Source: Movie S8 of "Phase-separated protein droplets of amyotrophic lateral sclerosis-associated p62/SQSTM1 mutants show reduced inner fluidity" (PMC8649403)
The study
P62 is an adaptor protein for selective autophagy that also binds KEAP1, a regulator of the antioxidant response, and gathers into bodies in cells. The authors compare wild-type p62 with missense mutants, most of them linked to amyotrophic lateral sclerosis, frontotemporal degeneration or Paget's disease of bone, in binding, signalling, turnover and the behaviour of the p62-positive structures.

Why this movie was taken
It is one of ten matching time-lapse movies, one for wild type and one for each mutant. This one shows G351A, an ALS/FTD-related mutation in the KEAP1-interacting region. GFP-tagged p62 G351A was expressed in human Huh-1 cells lacking their own p62, by doxycycline for 48 h according to the text. Single panel, greyscale; the bright signal is GFP-p62 G351A, with no marker for nucleus or cell outline. No photobleaching in this series. The printed clock runs from 3 min to 2 h 59 min; the frame interval is not stated. Scale bar 10 µm.

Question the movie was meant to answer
How do the p62 G351A-positive structures behave over time, in shape, size, number, position and any contacts with one another?

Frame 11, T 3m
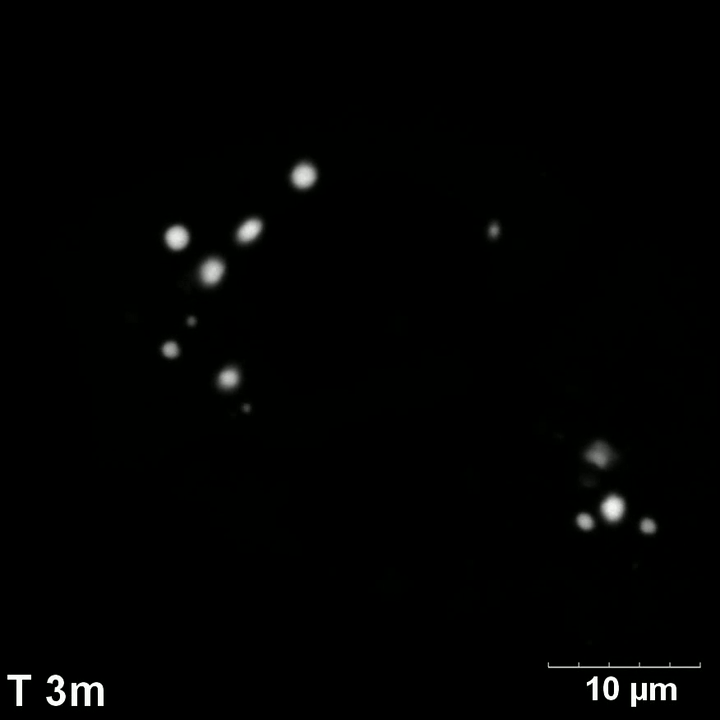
P62 builds its bodies by polymerising through its PB1 domain and binding polyubiquitin chains through its UBA domain. In other work, these filaments and chains condense into droplets that can fuse, exchange molecules and recruit autophagosome membrane through the LC3-interacting region; in Huh-1 cells the wild-type bodies are slow, gel-like droplets (PMC7782522). Next to that region lies the KEAP1-interacting motif, where G351A sits. KEAP1 held by p62 cannot send NRF2 for degradation, so the antioxidant programme rises, and G351A weakens both steps (PMC5062946). These Huh-1 cells have no p62 of their own, so the structures here cannot contain wild-type p62, and the film asks whether mutant bodies still move, meet, merge or disappear.

At 3 min two neighbouring cells have already sorted nearly all visible GFP-p62 G351A into about a dozen compact bodies, so the mutation does not prevent condensation. Only a trace of diffuse p62 remains in the cytosol; it faintly outlines both cells and spares a large rounded area in each, almost certainly the nucleus. The first cell holds a row of bodies along one side of its nucleus and a small one across from it; the distant cluster lies in the second cell. The larger bodies are about 1.5 µm across, the smallest around 0.6 µm. Several are round, as surface tension would make a liquid droplet, but two neighbours are oval and one body in the distant cluster is dim and irregular. These could be recent mergers, less fluid material, or bodies moving or partly out of focus. Roundness alone cannot prove fluidity; contacts will test it.

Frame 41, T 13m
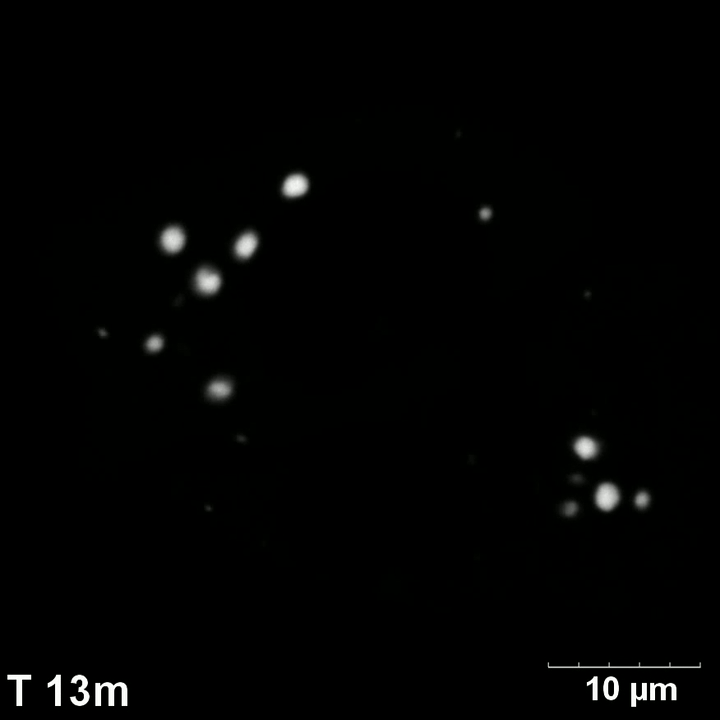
The two cells keep their large G351A bodies nearly in place, while some of the smallest ones wander. Over ten minutes the big bodies shift by roughly a micrometre or less, partly as a group, and none visibly fuse; a speck below the first cell's perinuclear row moved about 2 µm within the first two minutes, if it is the same one. Cytoplasmic crowding or tethering probably restrains large bodies more than small ones. One small body drew from about 2.3 to 1.8 µm from its mid-sized neighbour by 7 min, but then moved off again and faded more than 2 µm away at 12 min, so it probably left focus rather than merging.

A large body gained a notch by 11 min that persists at 13 min, perhaps a vesicle or other organelle pressing into it, or membrane wetting its surface, but neither is labelled. In the second cell, the dim distant body sharpened into a bright, round one, so its irregularity was probably mostly focus. The oval neighbour stays oval, which argues against a freely flowing droplet just after fusion.

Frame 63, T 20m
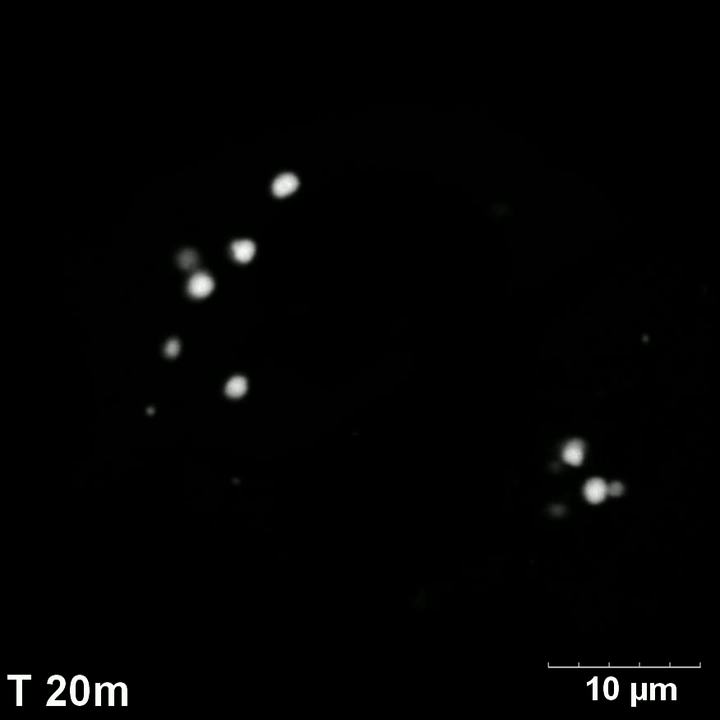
Both cells are bringing some G351A bodies into apparent contact, but no merger has happened yet. In the second cell's cluster, a small body closes on its large neighbour from about 2.3 to 1.4 µm between centres, mostly after 16 min, and now abuts it as a distinct bump. In the first cell's perinuclear row, a large body approaches the once-notched one, from about 3.5 to 1.9 µm. It fades from about 18 min while keeping its outline, so it is probably leaving the focal plane rather than dissolving or being degraded, and the two may overlap in depth without touching.

The once-notched body smoothed within a minute or two, whereas its oval neighbour became rounder and acquired a notch by 18 min. Such reversible shapes fit deformable material pressed by passing organelles, though rotation could look similar. This weakens my earlier argument that a lasting oval meant poor fluidity, although the uppermost body remains oval.

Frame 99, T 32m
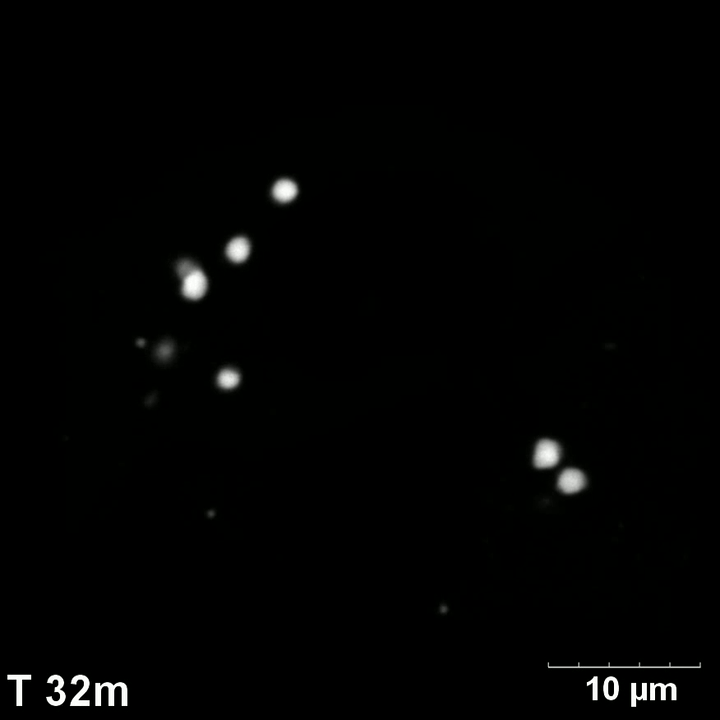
The second cell now appears to merge small G351A bodies into its two large ones, the strongest sign yet that this mutant's condensates can behave as liquids. The abutting small body sinks into its neighbour as a shrinking shoulder, leaving one slightly oval body by 26 min. A second small body touches the other large one around 24 min, becomes a bump, then only a blunt corner by 28 min; its host is still not quite round at 32 min. Relaxation over minutes suggests viscous material, probably because PB1 polymers and ubiquitin crosslinks resist flow, although sliding out of focus could mimic part of this.

Contact does not guarantee fusion. Those two large bodies now nearly touch but stay separate, and in the first cell the perinuclear pair overlaps without merging. Its dimmer partner brightens and fades repeatedly, supporting a depth offset over degradation. The small body across that cell's nucleus also blinks out and returns, and drops out again between 31 and 32 min, too abruptly for autophagic loss. The uppermost body, which I used as a lasting oval, has rounded, further weakening my case for poor fluidity.

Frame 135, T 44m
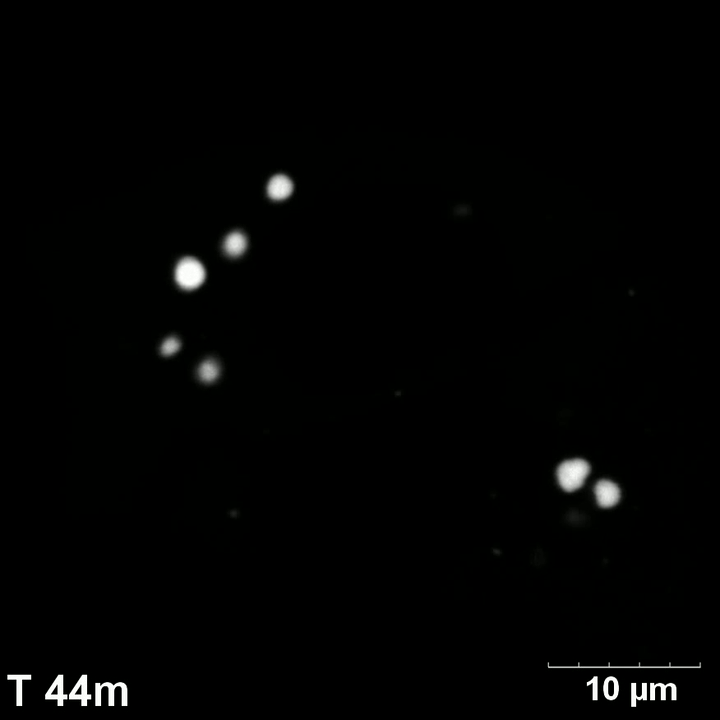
The first cell now appears to fuse the perinuclear pair of large G351A bodies, which I had described as overlapping without merging. The dimmer partner tucks in until only a shoulder remains at 42 min, and by 44 min there is one bright, round body about 2 µm across. Two droplets of roughly 1.5–1.6 µm pooling their volume would give about that size. The long overlap followed by quick rounding suggests that the bodies first had to reach the same depth or clear something between them. Exact stacking in depth remains possible, so the body must stay single. Lower in the row, a speck joins a mid-sized body as a tail at 40 min, which is gone by 42 min, probably another small merger.

In the second cell, the distant pair drifts over 2 µm together but stays separate. Both fade and recover by 44 min, which argues for movement in depth rather than degradation. One emerges lobed after looking mottled while dim, perhaps indented by unlabelled organelles.

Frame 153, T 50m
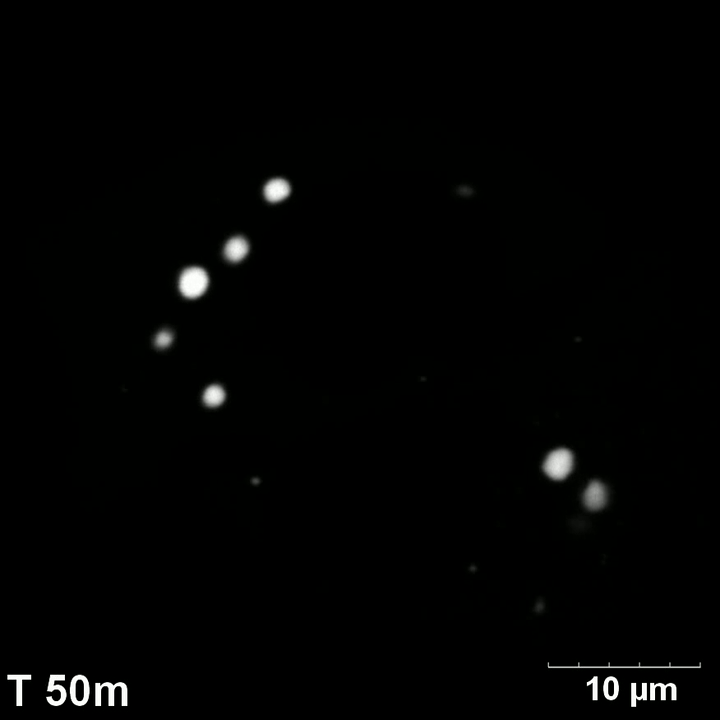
The cells pause the coarsening this time: no G351A bodies visibly merge, and neighbours move apart. In the first cell the newly merged perinuclear body stays single, bright and round at about 2 µm while drifting roughly half a micrometre, so exact stacking in depth is now unlikely and fusion the better reading.

Below it, two mid-sized bodies that had come within about 3 µm of each other separate to about 5 µm by the next minute, then hold roughly that spacing. Each moves about a micrometre in opposite directions, an abrupt step that suggests a brief pull by motors or a push from a passing organelle rather than slow diffusion. The lower one sharpens as it moves, so it also shifts in depth.

In the second cell, the lobed body keeps its indentation until about 47 min, then smooths to a slight oval, again fitting deformable, viscous material, though rotation remains possible. Its partner dims, partly recovers by 50 min and ends farther away (centres about 2.5 to 3.1 µm), so prolonged closeness has not made them fuse.

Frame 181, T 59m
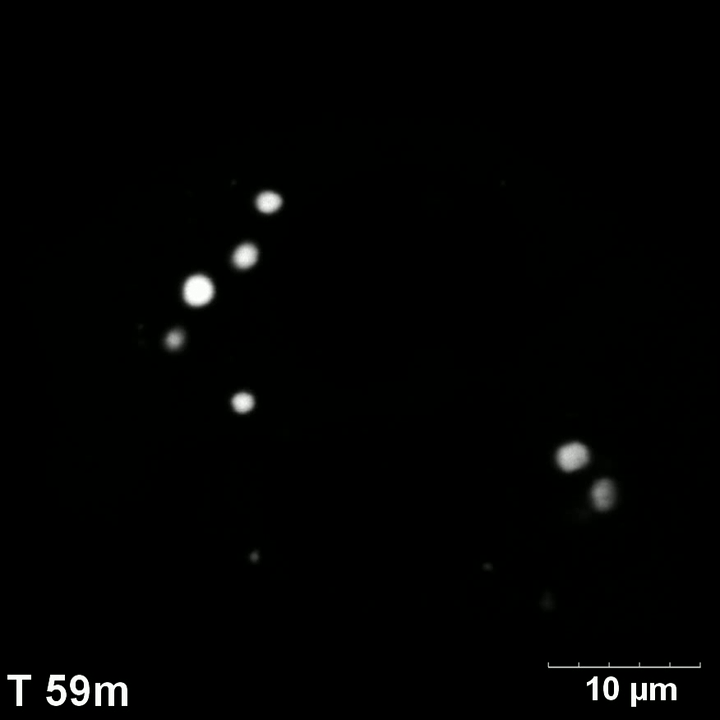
The two cells keep their seven larger G351A bodies, five in the first and two in the second, separate for another nine minutes, and the earlier perinuclear merger product is still single and round. Most bodies drift only a micrometre or so, but the first cell's lowest mid-sized one shuttles repeatedly over about 2 µm: inward by 53 min, back by 56 min, inward again at 57 min, partly back by 58 min and inward once more by 59 min. Its neighbours shift far less, so whole-cell drift cannot explain this. Alternating motor pulls, a tether or pushes from a moving organelle are likelier. It fades at 58 min and is bright again at 59 min, which fits movement in depth, not degradation.

The uppermost body develops a blunt point toward its nucleus from 53 to 56 min, then settles into an oval, as soft material pulled or squeezed might, although an unresolved small body joining it could look similar.

The second cell's pair stays about 3 µm apart. Its smaller member shows a dim interior by 56–58 min, perhaps an enclosed vesicle, a p62-poor pocket or an indentation seen face-on; dim, out-of-focus signal makes this uncertain.

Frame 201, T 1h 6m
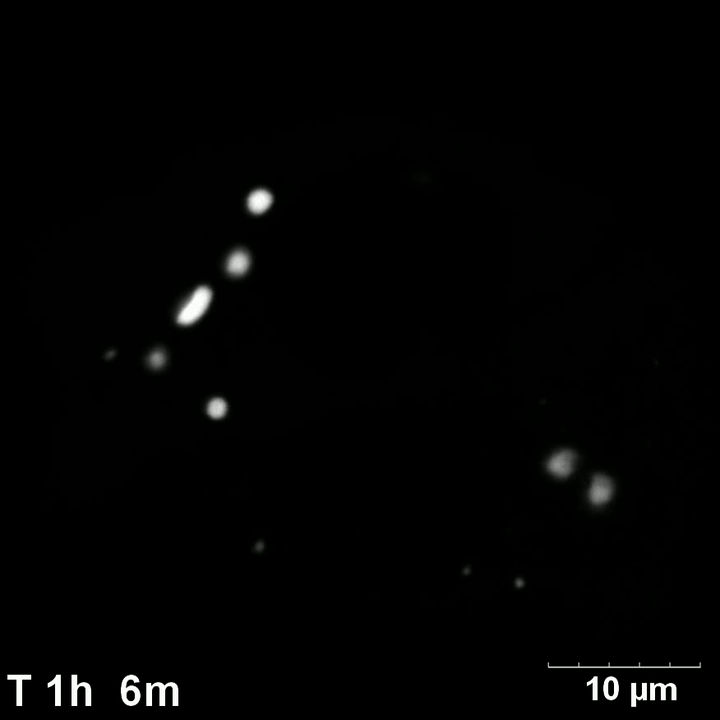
The first cell is now stretching its largest G351A body, the perinuclear merger product, into a slightly curved rod. It was still round at about 2.1 µm at 1 h 4 min; by 1 h 5 min it was a spindle, and by 1 h 6 min a rod roughly 3 µm long and 1.2 µm wide, lying along the row. It outgrew its former diameter while narrowing, so simple rotation cannot explain this, and all its row neighbours are still present, so none of them merged into it. The neighbours are not similarly stretched, which points to a local force: perhaps organelles squeezing it, motors pulling on it, or its surface spreading along a membrane, all unlabelled. It has not split. Rounding up again would suggest that surface tension restores it; a lasting rod would suggest sustained force or stiffening.

The uppermost body rounds up from its oval, while the lowest mid-sized one keeps shuttling in jumps, springing about 2 µm outward around 1 h 1 min, partly returning, then moving outward again by 1 h 5 min. In the second cell, the pair stays about 3 µm apart, dim, with notched outlines and no fusion.

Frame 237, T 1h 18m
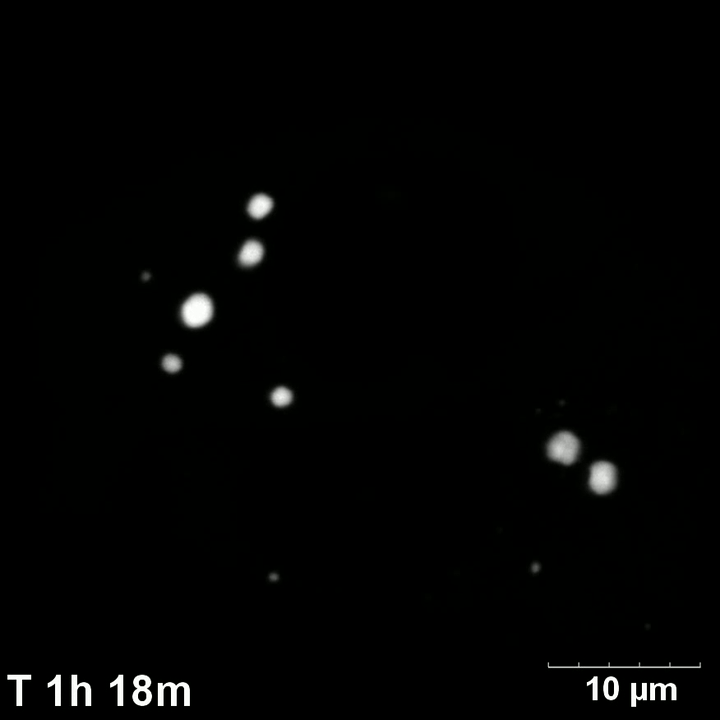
The first cell nearly pinches its largest G351A body in two, then lets it recover. By 1 h 8 min the rod, after shortening slightly, has become a dumbbell about 3.6 µm long with a narrow neck. The neck fills by 1 h 10 min, leaving an oval by 1 h 12 min, which slowly rounds to about 2.1–2.3 µm, close to its size before stretching. Fast early recovery that slows near roundness fits surface tension reshaping a viscous droplet once a transient force lets go. Squeezing through an organelle gap could explain both rod and neck, though opposing pulls remain possible.

The lowest mid-sized body makes a net inward move of about 4 µm along the strip of cytoplasm beneath the nucleus, in several uneven steps, dimming and brightening as it probably changes depth; intermittent motor transport or organelle pushing is plausible.

In the second cell's pair, one body becomes deeply notched, with a lobe toward its partner, then largely rounds by 1 h 18 min. They still do not fuse, so deformability alone does not ensure merger.

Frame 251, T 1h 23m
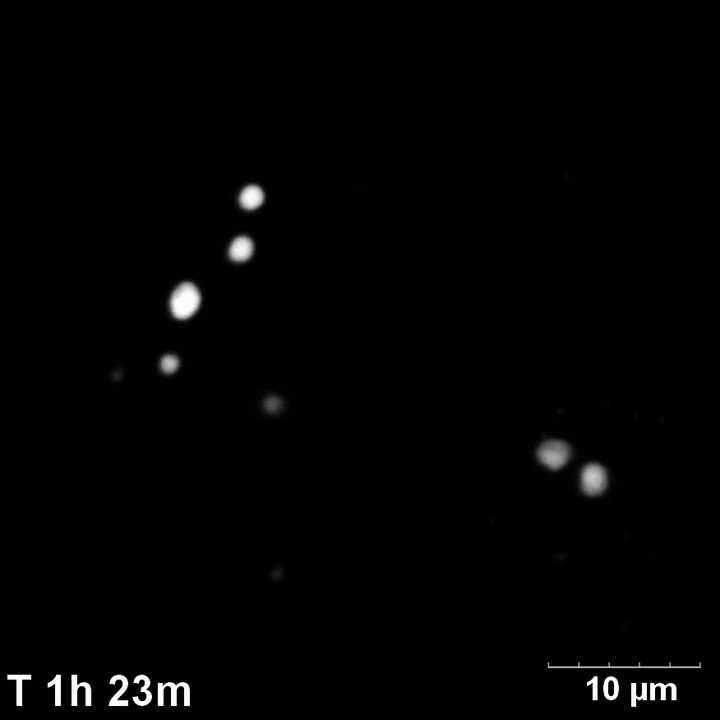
The two cells keep their seven larger G351A bodies separate, but the first cell deforms its largest again, more mildly than before. At about 1 h 20 min this body acquires a small dim pit facing away from the nucleus; the pit weakens as the body lengthens from nearly round to an oval of roughly 2.0 by 2.5 µm by 1 h 23 min. A vesicle or other organelle pressing into soft material is plausible, though a p62-poor pocket or rotation remains possible. So its recovery to near-round was not a final resting shape.

A speck outside the perinuclear row, if it is the same one throughout, reverses direction and covers over 5 µm between 1 h 20 and 1 h 21 min. That is probably motor transport, and it comes no closer than about 3 µm to the nearest body, without merging.

The lowest mid-sized body dims steadily from 1 h 21 min, with a blurred edge and little loss of width, so it is probably leaving focus again, not being degraded; recovery would confirm that. The second cell's pair stays about 3 µm apart, one flattening into a blunt wedge.

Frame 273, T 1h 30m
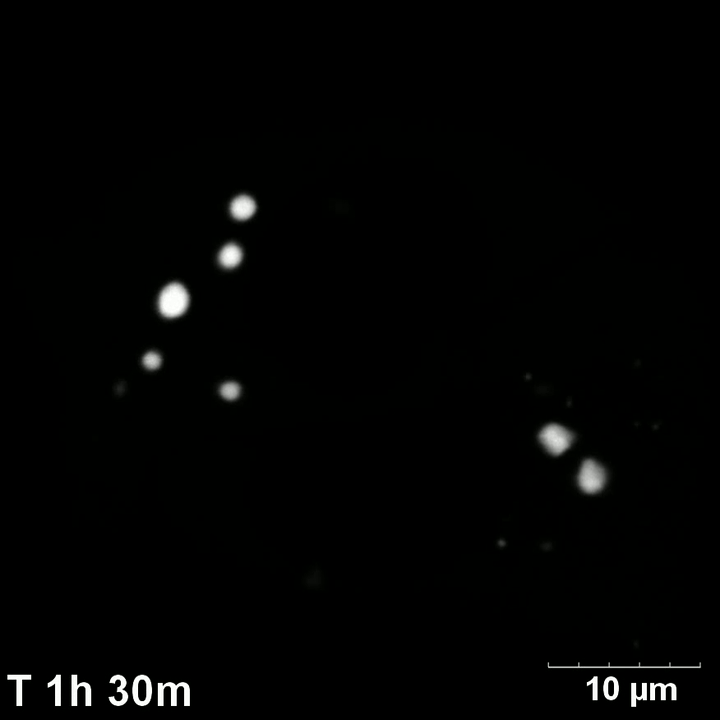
The two cells keep all seven larger G351A bodies intact and separate, and the first cell's lowest mid-sized one confirms that its fading was movement in depth, not degradation. It brightens by 1 h 25 min, nearly vanishes at 1 h 26 min, then is sharp and bright by 1 h 29 min. Autophagic loss would not reverse repeatedly within minutes. This body also swings outward, back and outward again by over a micrometre each time, ending nearly 3 µm from its start, whereas the row drifts less than about 1.2 µm. A fluctuating tether, opposing motors or a moving organelle could drive this.

The largest body stays a mild oval, about 2.0 by 2.3 µm, slightly rounder than before, so relaxation is incomplete or some pressure persists. In the second cell's pair, one body turns lobed and then pointed, while the other dims, recovers and tapers toward its partner. Their centres remain about 3 µm or more apart, without fusion; local squeezing is likely, though rotation could contribute.

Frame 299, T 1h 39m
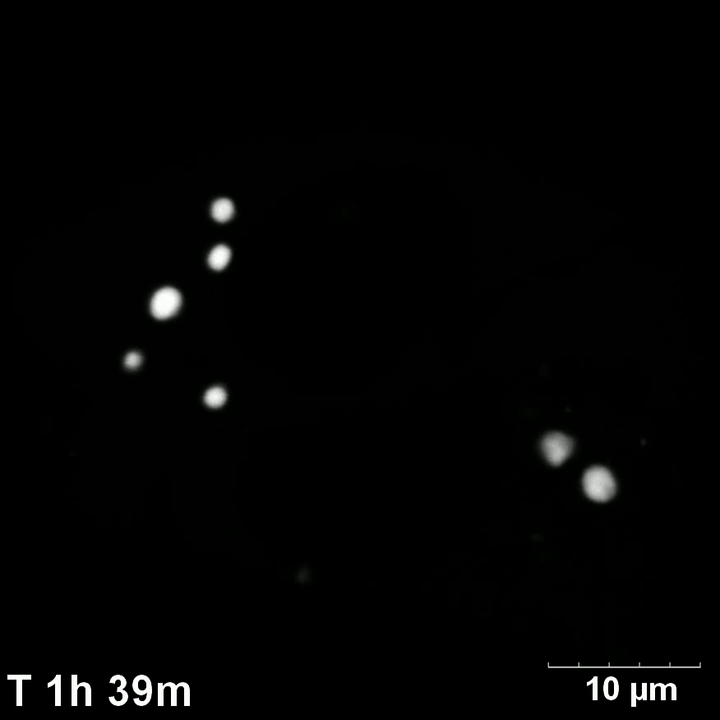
The two cells keep all seven larger G351A bodies separate for another nine minutes, with no visible merger, splitting or loss. In the second cell's pair, the tapered body smooths into a plump oval by about 1 h 34 min, while its partner stays angular throughout, shifting between lobes and a blunt wedge. Two bodies in the same surroundings therefore behave differently, which favours local pressure or attachment to organelles on one of them, although a difference in stiffness is possible. Their centres remain about 3.5 µm apart.

In the first cell's perinuclear row, the body beside the largest narrows into an oval from 1 h 33 min and remains so, and the largest stays mildly oval: relaxation is still incomplete, or forces persist. The row drifts outward by about 0.7–1.5 µm while the other cell's pair shifts less, probably partly by shared cytoplasmic or cell movement within the first cell. The lowest body dims until about 1 h 36 min, then is sharp and bright by 1 h 39 min, again fitting motion in depth rather than autophagic loss.

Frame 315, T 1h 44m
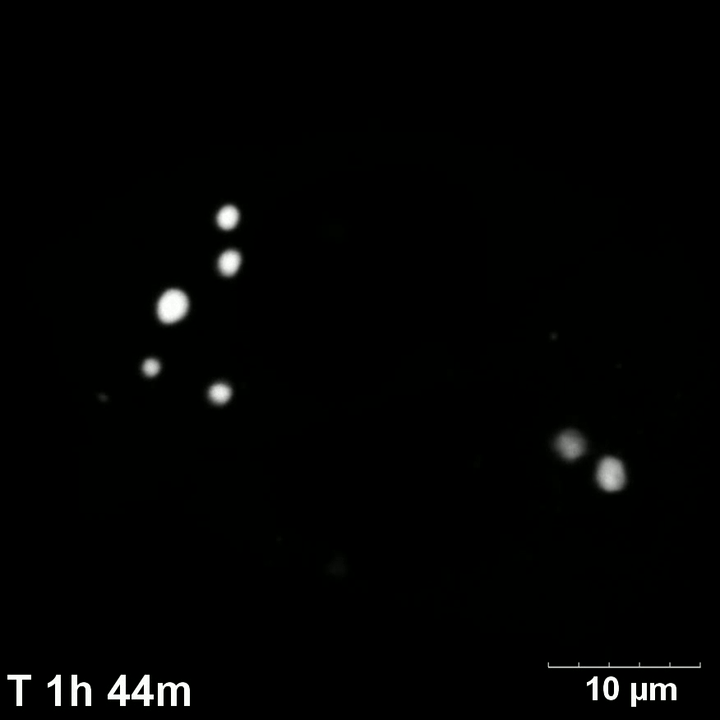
The two cells move their G351A bodies around without fusing, splitting or losing any of the seven larger ones. Six or seven of them shift in roughly the same direction by about 0.4–1.3 µm, including the pair in the second cell, so part of this may be both cells, or the field, moving together. The smallest row body exceeds that drift, moving about 1.3 µm inward, and the lowest one swings about a micrometre inward by 1 h 42 min before partly returning, so local forces also act.

A faint speck outside the row lingers until 1 h 42 min, jumps about 3 µm toward the smallest body by 1 h 43 min, then retreats to about 3.7 µm from its centre. If it is the same speck, brief motor transport is likely, and the approach did not produce contact.

The largest body and its neighbour remain mildly oval. In the distant pair, the angular member looks rounder but also dim and blurred, so lost focus may hide its corners; its partner narrows to an oblong. Their centres stay about 3.7 µm apart until 1 h 43 min, then close slightly to about 3.4 µm, still unfused.

